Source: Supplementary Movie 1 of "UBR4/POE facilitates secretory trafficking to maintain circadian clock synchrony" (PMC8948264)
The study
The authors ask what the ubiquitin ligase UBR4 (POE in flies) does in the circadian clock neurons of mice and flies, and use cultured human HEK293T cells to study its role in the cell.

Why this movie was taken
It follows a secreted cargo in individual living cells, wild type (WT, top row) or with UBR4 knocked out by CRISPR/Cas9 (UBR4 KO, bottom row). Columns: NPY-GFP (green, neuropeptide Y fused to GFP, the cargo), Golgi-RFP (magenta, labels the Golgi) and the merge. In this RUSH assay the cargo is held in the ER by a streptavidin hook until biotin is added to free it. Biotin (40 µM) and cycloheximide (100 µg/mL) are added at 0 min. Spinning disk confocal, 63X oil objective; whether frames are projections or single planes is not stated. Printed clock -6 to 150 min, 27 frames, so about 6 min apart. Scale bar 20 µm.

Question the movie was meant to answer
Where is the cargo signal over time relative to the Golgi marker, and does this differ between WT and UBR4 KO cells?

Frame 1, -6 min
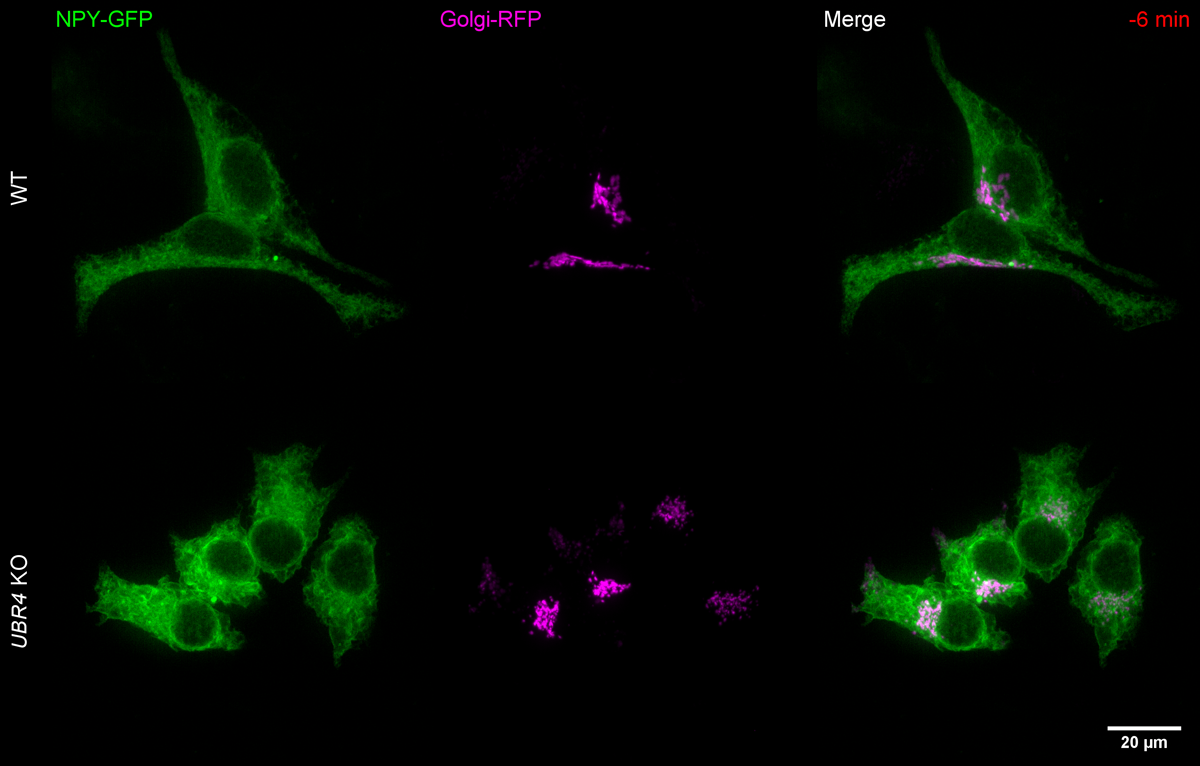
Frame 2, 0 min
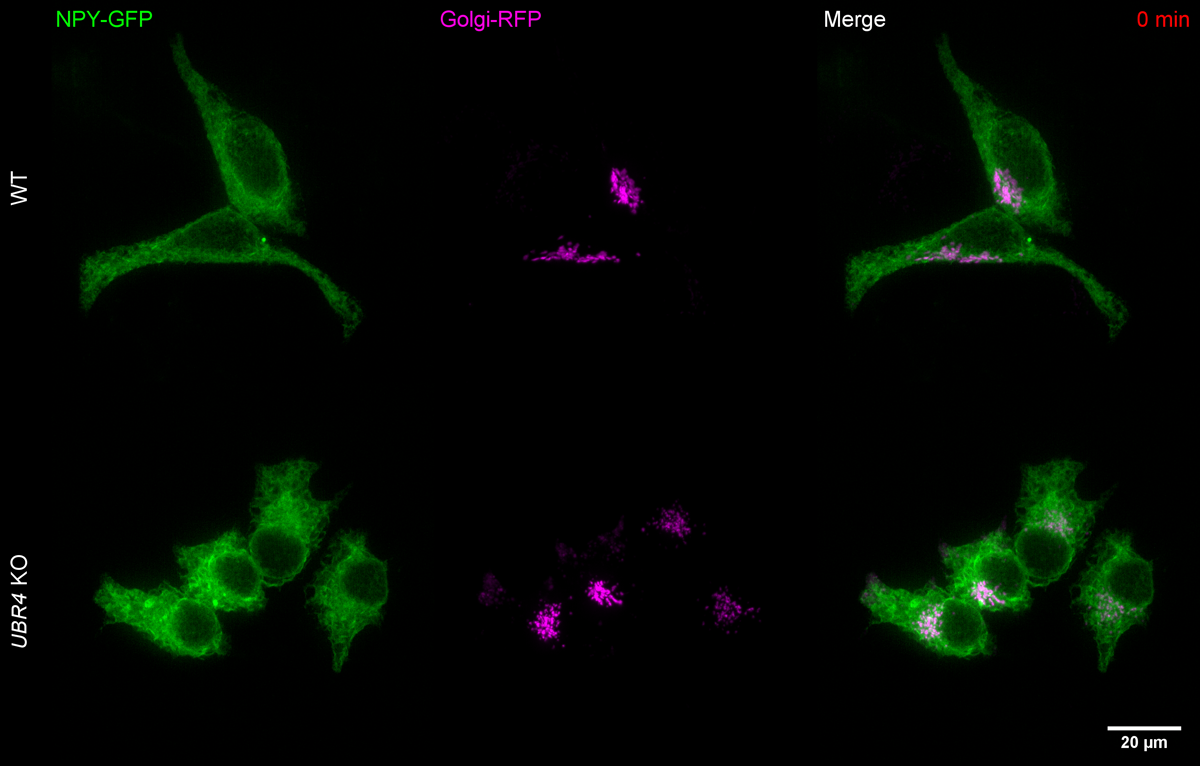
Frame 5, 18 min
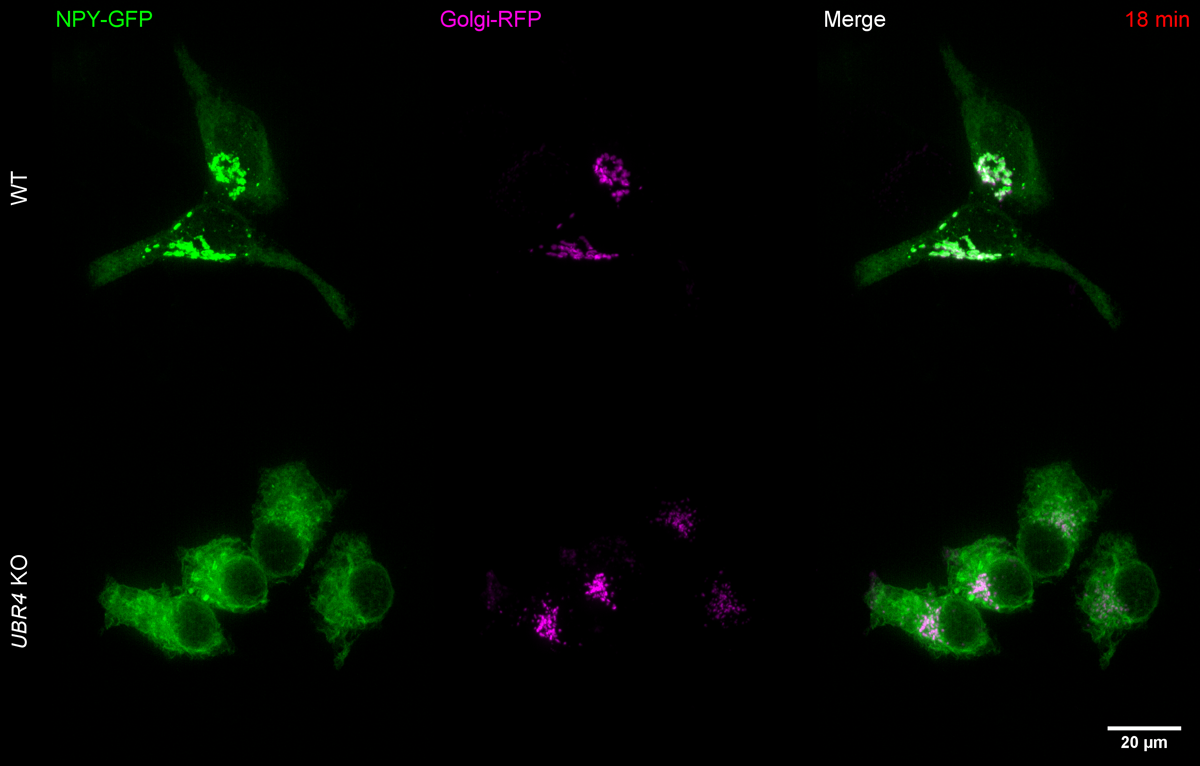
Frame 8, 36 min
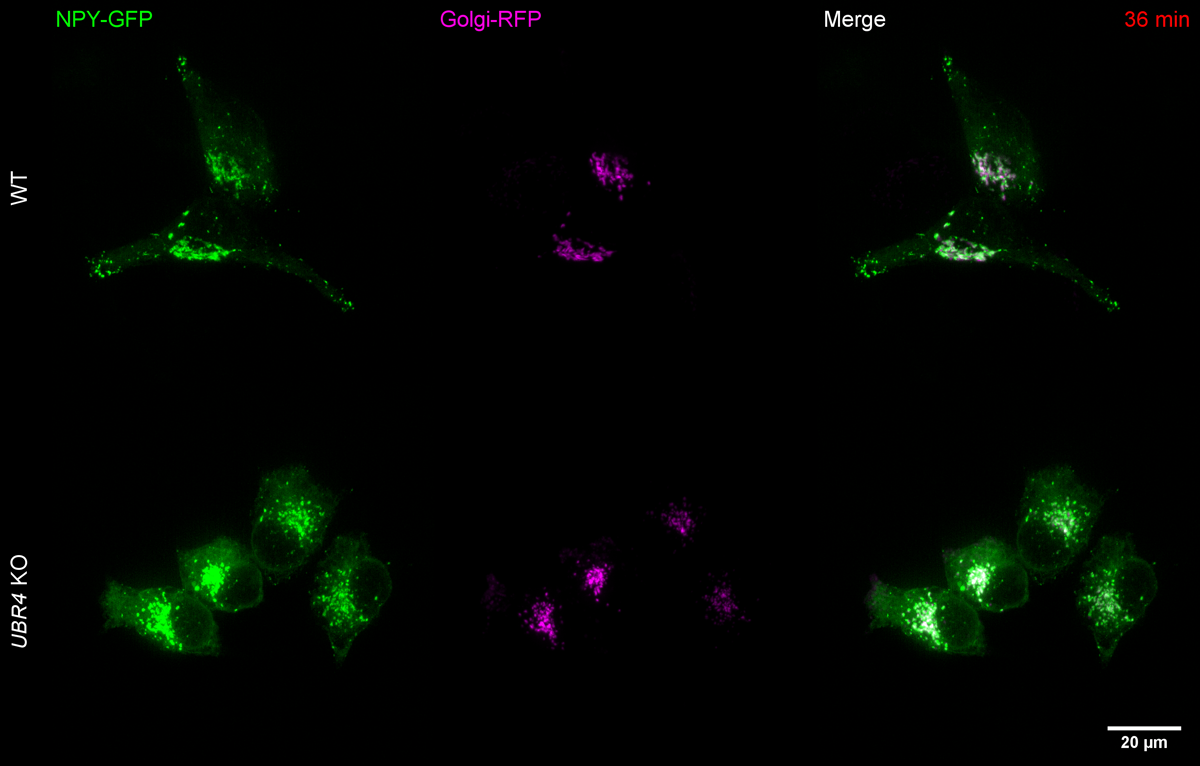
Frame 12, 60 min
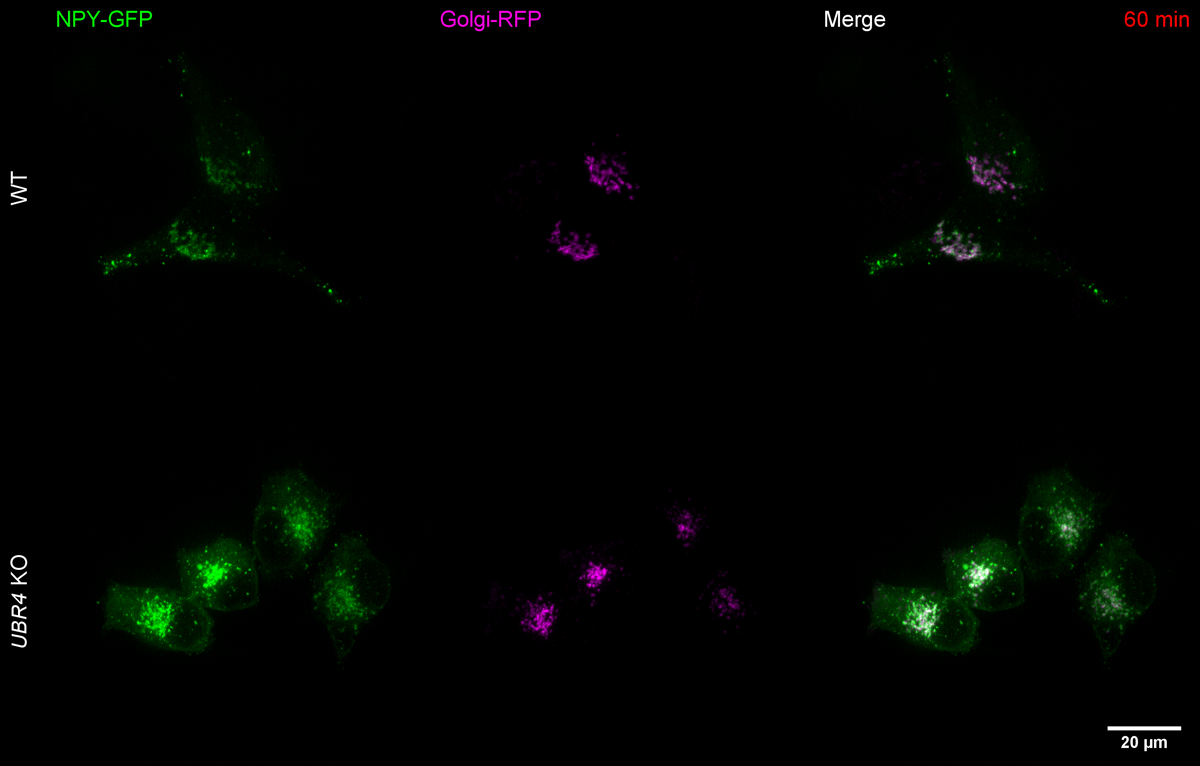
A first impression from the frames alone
All four knockout cells switch from ER to dots in the same 6 min interval, despite different cargo loads. Seen: cargo stays reticular with clear nuclear rims through 18 min, then all four cells show dots and Golgi filling at 24 min. WT makes its switch between 6 and 12 min. Known: biotin must displace cargo from the hook, and expression levels can affect the timing of release. Inference: if each cell's own hook or cargo level set the delay, a spread of start times would be expected, as the two left-hand cells start much brighter. A shared step points either to later effective biotin arrival in that well or to a threshold-like lag before ER export without UBR4. These readings have opposite consequences for the headline difference.

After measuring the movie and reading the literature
Knockout cells start cargo export late
In this single movie all 4 of 4 UBR4-knockout cells begin sending cargo from the ER to the Golgi about 16-20 minutes after biotin, against about 6 minutes in 2 of 2 normal cells; this is the reverse of the faster arrival the paper reports in fixed cells, and its cause, which the movie cannot test, is more likely the release assay than UBR4.

What cannot be tested comes first: there is one movie, with 4 knockout and 2 wild-type cells in separate fields, and no shared-dish control, hook measurement or live rescue. The cause of what follows is inferred.

Cargo held in the ER should leave soon after biotin frees it. Both wild-type cells do so: the Golgi is bright at 12 min and onset extrapolates to about 6 min. All four knockout cells still show a sharp ER network at 12 min, and their onsets extrapolate to 16.5-19.5 min. The gap survives changes of Golgi mask and a measure without the marker.

The first reader's wording, that all four switch in one interval whatever their load, holds only in part. Cell 3 has dots at 18 min. At 24 min the spot measure is raised in two of four, and the two brighter cells reach half-rise 3.5-5.5 min later. Onsets cluster; filling is graded. Loads span only 1.5-fold, so clustered onsets cannot rule out a hook effect, yet load does not explain the gap between rows, if display scales match.

The paper reports the reverse. In fixed cells at 15 min about 75% of knockout and 35% of wild-type cells have cargo in the Golgi, and GPI-GFP behaves alike. In the movie the Golgi ratio interpolated to 15 min is 4.5 and 4.8 in wild type and 2.2-2.3 in knockout. Fig. 6j samples every 24 min, so the conflict is hidden.

I favour late effective biotin release in the knockout field (about 50%). Slow responses to 40 uM biotin are reported in HEK293T cells, and high-expressing HeLa cells start later. Against it, both rows jolt together before 0 min and the knockout row is not jolted again, and published scatter is between cells rather than shared. A UBR4-dependent lag remains possible, and raised ER-chaperone terms in the knockout proteome make it conceivable, but two larger fixed data sets oppose it.

The paper's main claim survives in these cells. Aligned on its own onset, every knockout cell keeps more cargo in the Golgi at 60 min (7.6-13.1% of the starting total) than either wild-type cell (3.5, 5.3%), although the groups overlap at 30 min. What these six cells do not support is faster ER-to-Golgi arrival. That claim rests on one early fixed time point on a steep rise, which release timing could shift (inference).

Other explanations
A. Cell-by-cell hook/cargo level (20%). For: high-expressing HeLa cells respond later (PMC11811055); the 2 brightest of 4 KO cells fill slowest; hook and cargo are on one plasmid. Against: WT cells of similar load start about 11 min earlier; KO onset does not follow brightness (r=0.19). Green is only a proxy for hook, and a 1.5-fold load range is too narrow for tight onset to exclude it.
B. UBR4- or clone-dependent lag before ER export (15%). For: 4 of 4 KO and 0 of 2 WT; load overlaps; the KO proteome shows raised unfolded-protein-response and ER-chaperone terms (Fig. 7a,c), which could slow cargo leaving the ER (inference). Against: opposite to the paper's fixed cells for two cargoes; genotype is confounded with field and perhaps chamber or day.
C. Clock or montage offset between rows (12%). For: a two-frame shift nearly aligns onsets. Against: the -6 to 0 min jump is at the same clock position in both rows.
D. Rows swapped (<2%). Against: the lower row has the retained cargo and compact Golgi expected of KO.
E. Focus, bleaching or display artefact (<2%). Against: sharp ER tubules in KO at 12-18 min; KO green down only 11-13% by 24 min.

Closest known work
Nearest: PMC12708715 (opened). RUSH with 40 uM biotin gives variable release times in HeLa, and not all HEK293T or MDCK cells respond at once; biotin methyl ester makes release prompt. Same: slow start at the same biotin dose in the same cell line. Differs: scatter within a dish, other cargo, no UBR4.
PMC11811055 (opened): HeLa, VSVG cargo; 53% of cells peak within 20 min and high expressors start later. Same: load-linked delay. Differs: here load does not explain the gap between rows.
PMC8948264 (source, opened): same assay and cells; opposite order of arrival in fixed cells.
PMC10063606 (abstract only): delayed Golgi export of RUSH proinsulin, a later step.
Searches found no other UBR4 trafficking paper.
Left as new: only that this published movie, 4 KO and 2 WT cells, runs opposite to the fixed-cell arrival result it is said to confirm.

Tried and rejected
Saturation or focus as the cause of onset. Repeated frames, or a second jolt of the KO row (none). Integrated load as the cause of the gap between rows (overlapping). Dependence on Golgi mask size or marker (none). Whether the lag creates the paper's retention: aligned on each cell's own onset, Golgi green as a share of starting total at +60 min is 7.6-13.1% in 4 of 4 KO and 3.5, 5.3% in 2 of 2 WT; at +120 min 4.8-10.3% against 0.8, 1.8%. So the lag does not create it. Against this: at +30 min the groups overlap (KO4 12.6%, lower WT 13.9%), and measured from the Golgi peak KO4's half-time of 33 min is close to lower WT's 30. Saturated Golgi pixels (6-238 of 600 at most, in both rows) make peak-based half-times approximate.

